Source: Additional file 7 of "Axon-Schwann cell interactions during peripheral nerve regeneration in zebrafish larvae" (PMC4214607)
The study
The authors cut the posterior lateral line nerve of living zebrafish larvae with an electric pulse, between its ganglion and the first neuromast (a sensory organ in the skin), and follow axons and Schwann cells (the glia along the nerve) afterwards.

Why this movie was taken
To look at cut axons in a larva with no Schwann cells along the nerve. The larva was treated with the ErbB inhibitor AG1478 from 10 to 58 h post fertilization, which stops Schwann cell precursors from migrating; the drug was then washed out and the nerve cut at 72 h. It carries neuroD:EGFP (lateral line axons) and Brn3c:GAP43-GFP (membrane GFP; the paper does not say what it marks, but this line is generally used for neuromast hair cells). Both are GFP, shown here as one grey-scale panel. Confocal, anaesthetised larva, from 29 to 34 h after the cut; 48 frames, so roughly 6 min apart if evenly spaced. No clock or scale bar is visible in the first and last frames; orientation is not stated.

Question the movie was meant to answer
How do cut axons behave over these hours when Schwann cells are absent?

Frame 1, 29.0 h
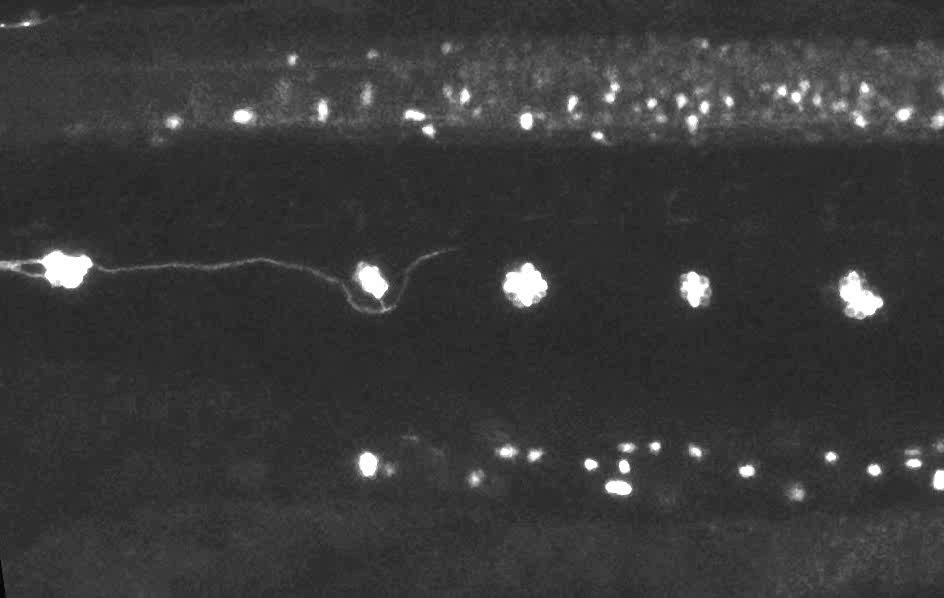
The posterior lateral line nerve links skin neuromasts to the brain: sensory neurons in a ganglion behind the ear send axons along the flank to the hair cells, which detect water movement. After a cut, the severed distal axons normally fragment and are cleared within hours, with or without Schwann cells, and the proximal stumps regrow; without Schwann cells many regrowing axons wander off the path [PMC3780720]. Here ErbB inhibition should have kept Schwann cells away, although no glial marker confirms it, so the movie asks what axons do on their own.

At 29 h, a thin axon or small fascicle marked by neuroD:EGFP has probably regrown from the ganglion side, where two parallel strands meet the first neuromast in view. Beyond it, one visible process curves around the second neuromast with a short twig toward its hair cells, and ends as a tapering tip a little over halfway to the third. One frame cannot show whether that tip is advancing. The three farther neuromasts keep bright hair-cell clusters but show no detectable axon, consistent with cleared distal axons and denervation. Their close spacing fits the extra neuromasts that form when lateral line glia are missing [PMC3957165]. The scattered cells dorsally are probably spinal neurons, and those ventrally probably enteroendocrine cells of the gut, both known to express a neurod reporter [PMC3250405].

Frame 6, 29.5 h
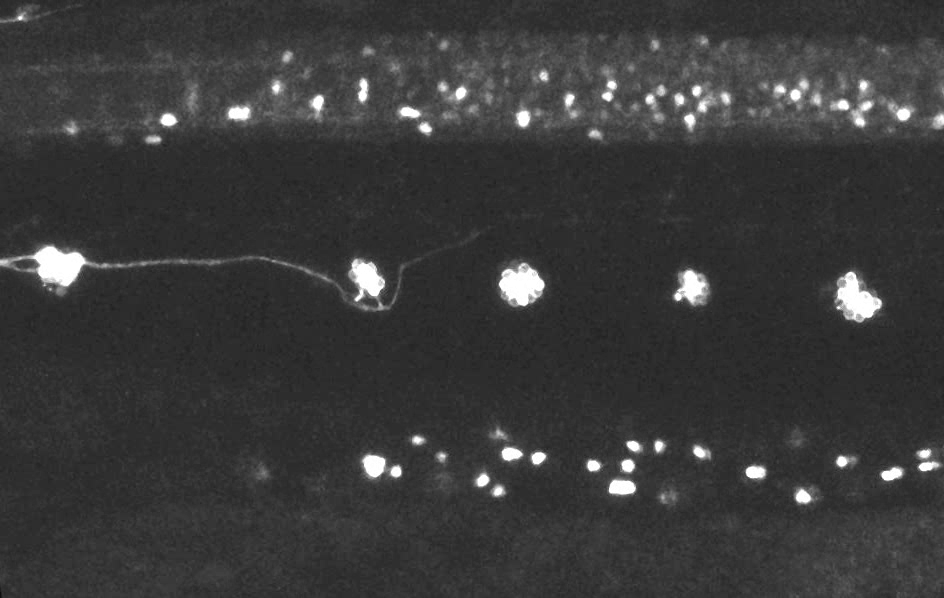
The leading axon is exploring rather than advancing steadily. Its visible end, labelled by neuroD:EGFP, first shortened back toward the second neuromast, then from about 29.4 h could be followed much farther out. It now ends just short of the third neuromast's level and dorsal to its hair cells. A growth cone may have withdrawn weakly attached membrane and then extended again. However, faint specks at 29.2 to 29.3 h already lay ahead of the visible end, near the path the axon then filled, so a very thin tip may have been present throughout and merely become easier to see.

The axon's terminal stretch has also changed course: its smooth curve became a sharp bend beside the second neuromast followed by a nearly straight run. Tip traction against an anchored point is a plausible cause. The segment between the first two neuromasts kept its route, so remodelling is concentrated near the tip.

The three farther neuromasts still show no clear innervation. Small projections newly visible at the second and fourth could be hair-cell parts, so they are not evidence of new axon branches.

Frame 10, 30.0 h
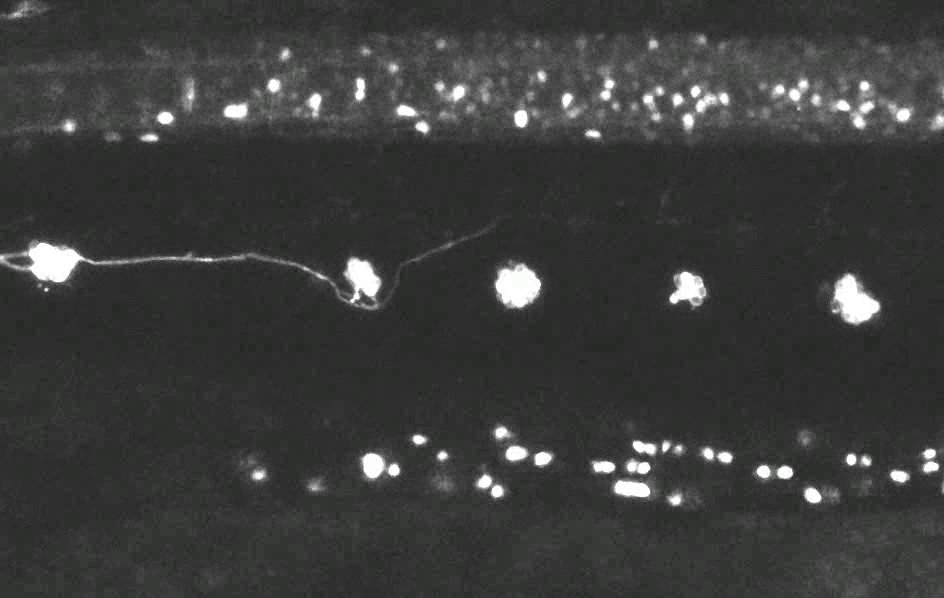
The axon is holding its new course rather than extending rapidly. Its faint tip crept forward by about 29.6 h, then hovered dorsal to the near edge of the third neuromast, so net growth is small. Behind it, the sharp bend beside the second neuromast persisted, opening only slightly, while the stretch beyond it stayed nearly straight. A taut process between an adherent tip and a fixed point at the bend would look like this, although tension is not measured here. The axon also looks much brighter, but it has not widened, and spinal and gut cells brightened over the same time, so better signal rather than thickening is the likely reason. The twig to the second neuromast's hair cells persists, and the axon still passes dorsal to the third neuromast without a visible branch.

Very faint lines ahead of the tip may mark the horizontal myoseptum, the nerve's usual route, or thin neurites; I cannot tell which.

Many ventral cells now appear as side-by-side pairs displaced in the same direction. Such synchronous doubling is best explained by gut movement during acquisition, not division, and it supports their proposed enteroendocrine identity.

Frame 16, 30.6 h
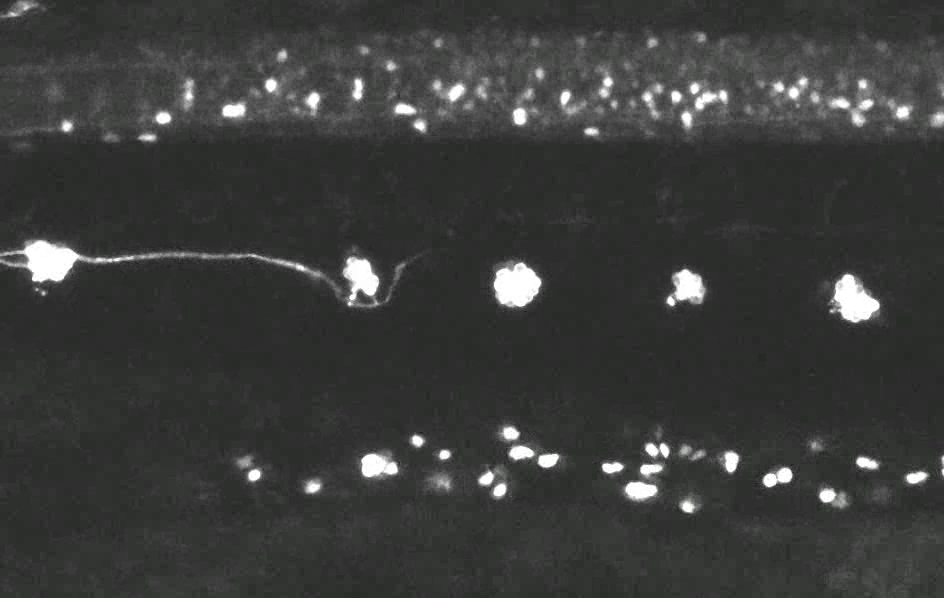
The axon has not kept its forward reach, and its leading part is being withdrawn into a swelling. The visible end was shorter at 30.1 h, and by 30.3 h the bright terminal stretch had collapsed back to the bend beside the second neuromast, where GFP-filled axon piled up as a bulb. Only a thin, faint thread still ran ahead of it, varying in length to 30.6 h. The bend brightened roughly twofold just as the stretch beyond it faded, which fits a retraction bulb with a trailing remnant and suggests that the axon was held at the bend for a time. Dimming or focus loss is a poor explanation, since the rest of the axon was near its brightest and the nearby third neuromast looked sharper. A poorly anchored growth cone might behave this way without Schwann cells, though there is no control here.

Between the first two neuromasts, the axon remains continuous, without beading or gaps, which argues against general degeneration. The farther neuromasts still show no clear innervation.

The paired ventral cells merged into single spots, then separated again, supporting gut movement rather than division.

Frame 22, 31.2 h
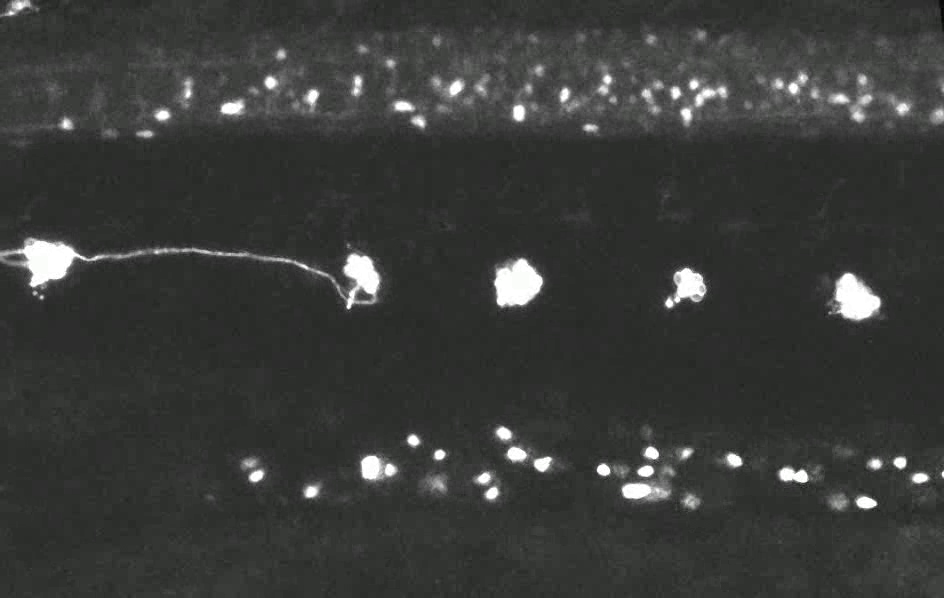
The axon has withdrawn its remaining stub beyond the second neuromast, and this looks like true retraction. Between 30.6 and 30.7 h its visible end dropped back past the bend where the bulb had sat, so any hold at that point was temporary. The stub then shortened further to about 31.0 h without reappearing, while the shaft behind it kept its brightness and hair-cell outlines in the fourth neuromast stayed clear, so dimming or focus loss is a weak explanation. The axon then slowed, and its end now forms a small loop tucked under the second neuromast, against its hair cells.

The turn at the neuromast's ventral edge has outlasted the bend, making it the likelier lasting anchor, perhaps through contact with hair cells or their support cells. A growth cone without Schwann cells may lack adhesion beyond that point, though this movie alone cannot show that.

The axon between the first two neuromasts remains continuous, without beading or fragmentation, which favours local tip withdrawal over degeneration. The farther neuromasts still have no visible axon.

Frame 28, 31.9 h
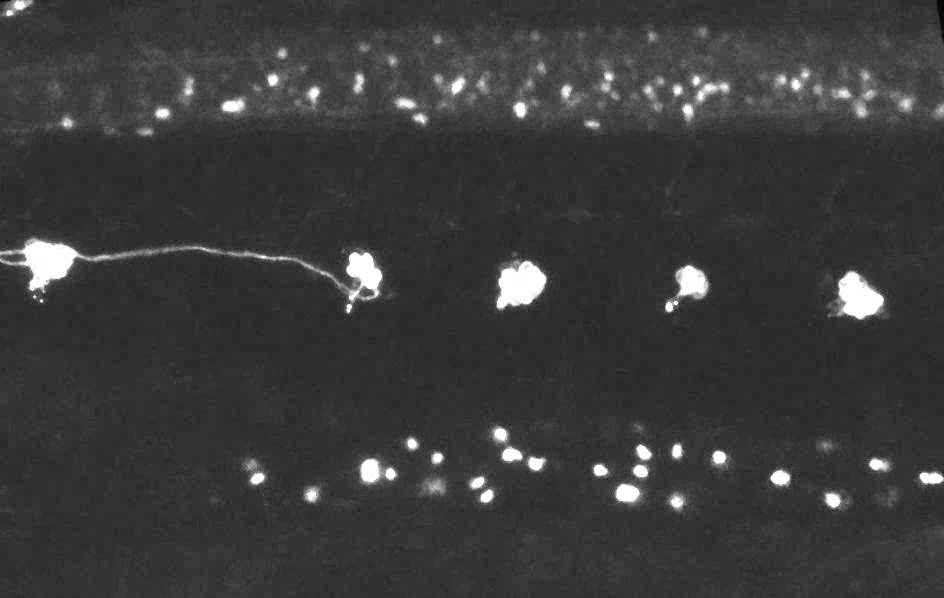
The axon has stopped withdrawing and is holding at the second neuromast, which supports contact there as the limit of its retraction. Its terminal loop stays under the hair cells throughout, but shrinks from an angular shape to a small rounded curl along their ventral edge. This probably reflects residual slack being taken up, or a growth cone reshaping against the organ. A very faint wisp just beyond the curl could be a new filopodium, but it is too weak to count as regrowth.

Between the first two neuromasts, the axon remains continuous, with slight kinks and a few brighter spots. These may be ordinary varicosities or transported cargo; without gaps, they do not indicate degeneration. The three farther neuromasts keep their hair-cell clusters but gain no visible axon, so hair cells nearby have not visibly drawn the axon onward during this pause.

The ventral cells again alternate between paired and single images, consistent with gut movement.

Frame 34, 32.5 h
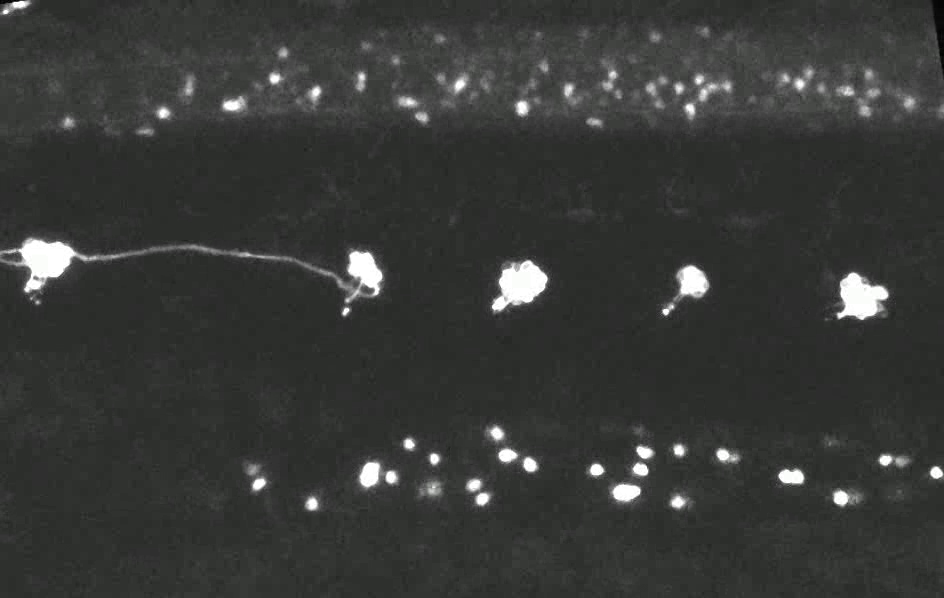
The axon remains stalled at the second neuromast, neither regrowing nor degenerating. Its terminal curl still hugs the ventral edge of the hair-cell cluster. The faint wisp beyond it lasted to about 32.1 h and was gone by 32.2 h without elongating, so if it was a filopodium, it did not mature into a new leading process. The stretch back to the first neuromast is still continuous, and its brighter spots are less distinct, which fits moving cargo or the general fading of the signal better than fixed degenerative beads.

In the fifth neuromast, a rounded cell body bulged from the edge away from the ganglion at about 32.3 h, stood nearly apart from the cluster at 32.4 h, and lay back against it by 32.5 h. It may be a labelled hair-cell progenitor rounding up to divide, or a hair cell being extruded; no daughter pair or fragments are visible yet.

The bulb-tipped projections on the second to fifth neuromasts are lengthening together, by similar amounts and in roughly the same ventral, ganglion-ward direction. Because they do so with or without a visible axon, they are probably parts of hair cells, most likely apical bundles being laid over, rather than axon branches. The short link from the axon's curl to the second neuromast's hair cells is a separate structure.

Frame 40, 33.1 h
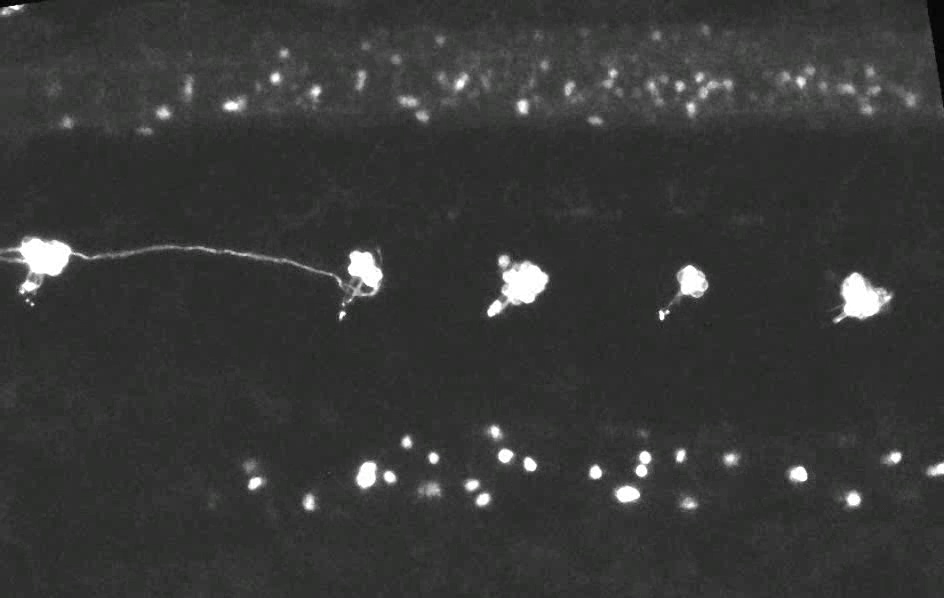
The axon is still parked at the second neuromast, and no process crosses toward the third. Its last approach can now be resolved: from about 32.7 to 33.0 h two thin parallel strands run side by side to the hair-cell cluster, so at least here it is probably a small fascicle, or an axon that splits near its target. Its terminal curl stays on the ventral edge of the cluster. The stretch back to the first neuromast is fainter than two hours ago but continuous, and spinal cells have faded over the same time, so this is probably loss of signal, not thinning or degeneration.

The clearest change is in the third neuromast, where a cell bulged from the dorsal edge facing the ganglion at about 32.9 h, stood out as a nearly separate sphere by 33.0 h, then looked smaller and dimmer by 33.1 h. It could be a hair-cell progenitor rounding for division, or a hair cell being extruded; the shrinking leans slightly toward loss. In the fifth neuromast, the earlier bulge has become a tapered edge holding a small bright body, without a clear daughter pair. That also looks more like shrinkage than division, but neither fate is confirmed. Both neuromasts lack a visible axon, so this remodelling apparently does not require contact with this axon.

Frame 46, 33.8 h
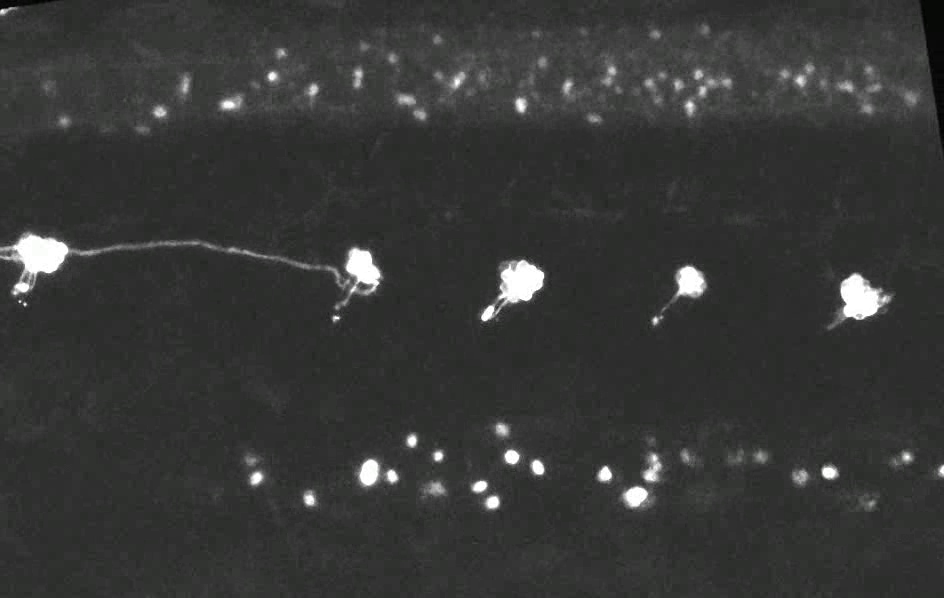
The axon is still holding at the second neuromast, but it is not inert. A short spike stood out at about 33.5 to 33.6 h from where the far end of its curl meets the hair cells, on the side facing the third neuromast, and was gone by 33.7 h. It was probably a filopodium that failed to persist, although a process from a hair cell is possible because both carry GFP. No process crosses toward the third neuromast.

The final approach is also being reshaped: the gentle descent into the hair-cell cluster became a sharper, step-like turn at the edge facing the ganglion, developing over this interval and clear by 33.8 h, with short links between the axon and the cluster. Local adhesion with slack shifting along the axon could produce this. The stretch from the first neuromast remains continuous, which again argues against degeneration.

In the third neuromast, the small rounded cell stayed at the edge of the cluster to 33.4 h and could no longer be distinguished by 33.5 h. No daughter pair or drifting debris appears, so reincorporation and loss both remain possible.

Posterior ventral cells dim and double together at 33.8 h while nearby neuromasts do not, again pointing to gut movement.

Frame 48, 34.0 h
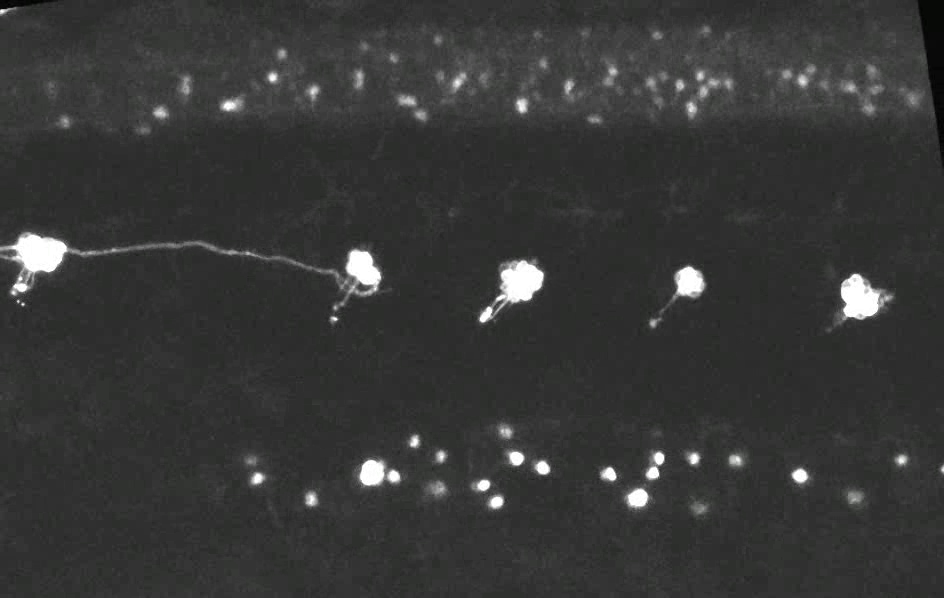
The axon is still held at the second neuromast, but its tip may again be exploring. At 34.0 h a short, thin spike points from the terminal curl toward the third neuromast. It was not evident at 33.9 h, so it is probably a new filopodium. The earlier wisp and the spike at 33.5 h both vanished within about half an hour, and one frame cannot show that this one will last. The final approach still drops steeply beside the cluster, with short links to the hair cells, so that bend has lasted beyond a single frame and is unlikely to be a focus effect.

Over these five hours, the axon reached toward the third neuromast, withdrew, and then held for about three hours without degenerating. Repeated short-lived processes at the curl suggest that it could still probe but did not sustain growth. That fits poorly supported, poorly guided growth without Schwann cells, though one larva without a control cannot establish the cause.

The posterior ventral cells returned to sharp, single spots together, again as expected from gut movement.

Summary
Lateral line neurons send axons from a ganglion behind the ear to neuromast hair cells. After a cut, distal axons normally degenerate and proximal stumps regrow, usually along Schwann cells, which the drug should have removed here. At 29.0 h, an axon or small fascicle, probably regrown, passed two neuromasts and ended in a tapered tip over halfway to the third. By 29.5 to 30.0 h it reached nearly to the third neuromast's level, dorsal to its hair cells, running straight from a sharp bend beside the second. From about 30.1 h it withdrew. By 30.3 h its bright end had collapsed into a bulb at the bend with a faint thread ahead, and by about 31.0 h only a small loop remained under the second neuromast's hair cells, where contact probably stopped it. It held there for about three hours, neither fragmenting nor advancing, while short processes appeared at the curl (31.6 to 32.1 h, 33.5 h, 34.0 h); the first two vanished. The three farther neuromasts kept their hair-cell clusters with no detectable axon, and cells in two of them bulged transiently.

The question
The movie answers partly. Without Schwann cells, this axon explored, failed to keep its forward growth, retracted and stalled, while its shaft stayed intact. The 29.0 and 30.0 h frames show the reach, 30.3 h shows the bulb, 31.2 h shows the loss, and 33.1 and 34.0 h show the hold. Withdrawal after 30.0 h is well supported, because the shaft was near its brightest and the nearest neuromast was sharp as the tip vanished; the earlier jump at 29.4 h may be only a faint tip becoming visible. Changes in shaft brightness followed those of spinal cells, so they do not report thickening or thinning. Lost guidance or adhesion is a plausible cause. In earlier work without Schwann cells, regrowing axons wandered but grew at normal speed, and control nerves reached the tail tip by 24 h [PMC3780720]. In another larva of this study given the same treatment, the leading axon gained ground before looping, so full withdrawal is not the only outcome. This is one larva, with no matched control and no glial label. The cut and early regrowth were not filmed, so a spared axon cannot be excluded.

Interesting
1. The second neuromast may act as a stopping point. Retraction ended at its hair cells, so local adhesion or target-derived signals could hold the axon. Removing hair cells alone did not alter regrowth in earlier work, but removing whole neuromasts as well as glia blocked it [PMC3780720], so support cells are a good candidate. Moderate to low confidence, from one event. Ablate hair cells alone or the whole neuromast before retraction and see whether the axon withdraws farther.

2. Bulb-tipped projections lengthened together on the second to fifth neuromasts, pointing roughly the same way, including on those without a visible axon. They are probably hair bundles. A rolling larva would carry the skin organs ventrally over the spinal cord by at least as much as the bundles lengthened, and they moved far less, so roll is unlikely; bundles dragged over as the body shifts against its mounting medium, or growing longer, are alternatives. Moderate confidence that they are hair-cell parts, low for the cause. Reconstruct the volume with a kinocilium marker and track the cupula.

3. Neuromasts without a visible axon remodel: a cell rounded out of the fifth near 32.4 h and the third near 33.0 h. Each then shrank with no clear daughter pair, leaning toward hair-cell loss over progenitor division, independent of contact with this axon. Low confidence in either fate. Image nuclear and death reporters in cut and uncut larvae.

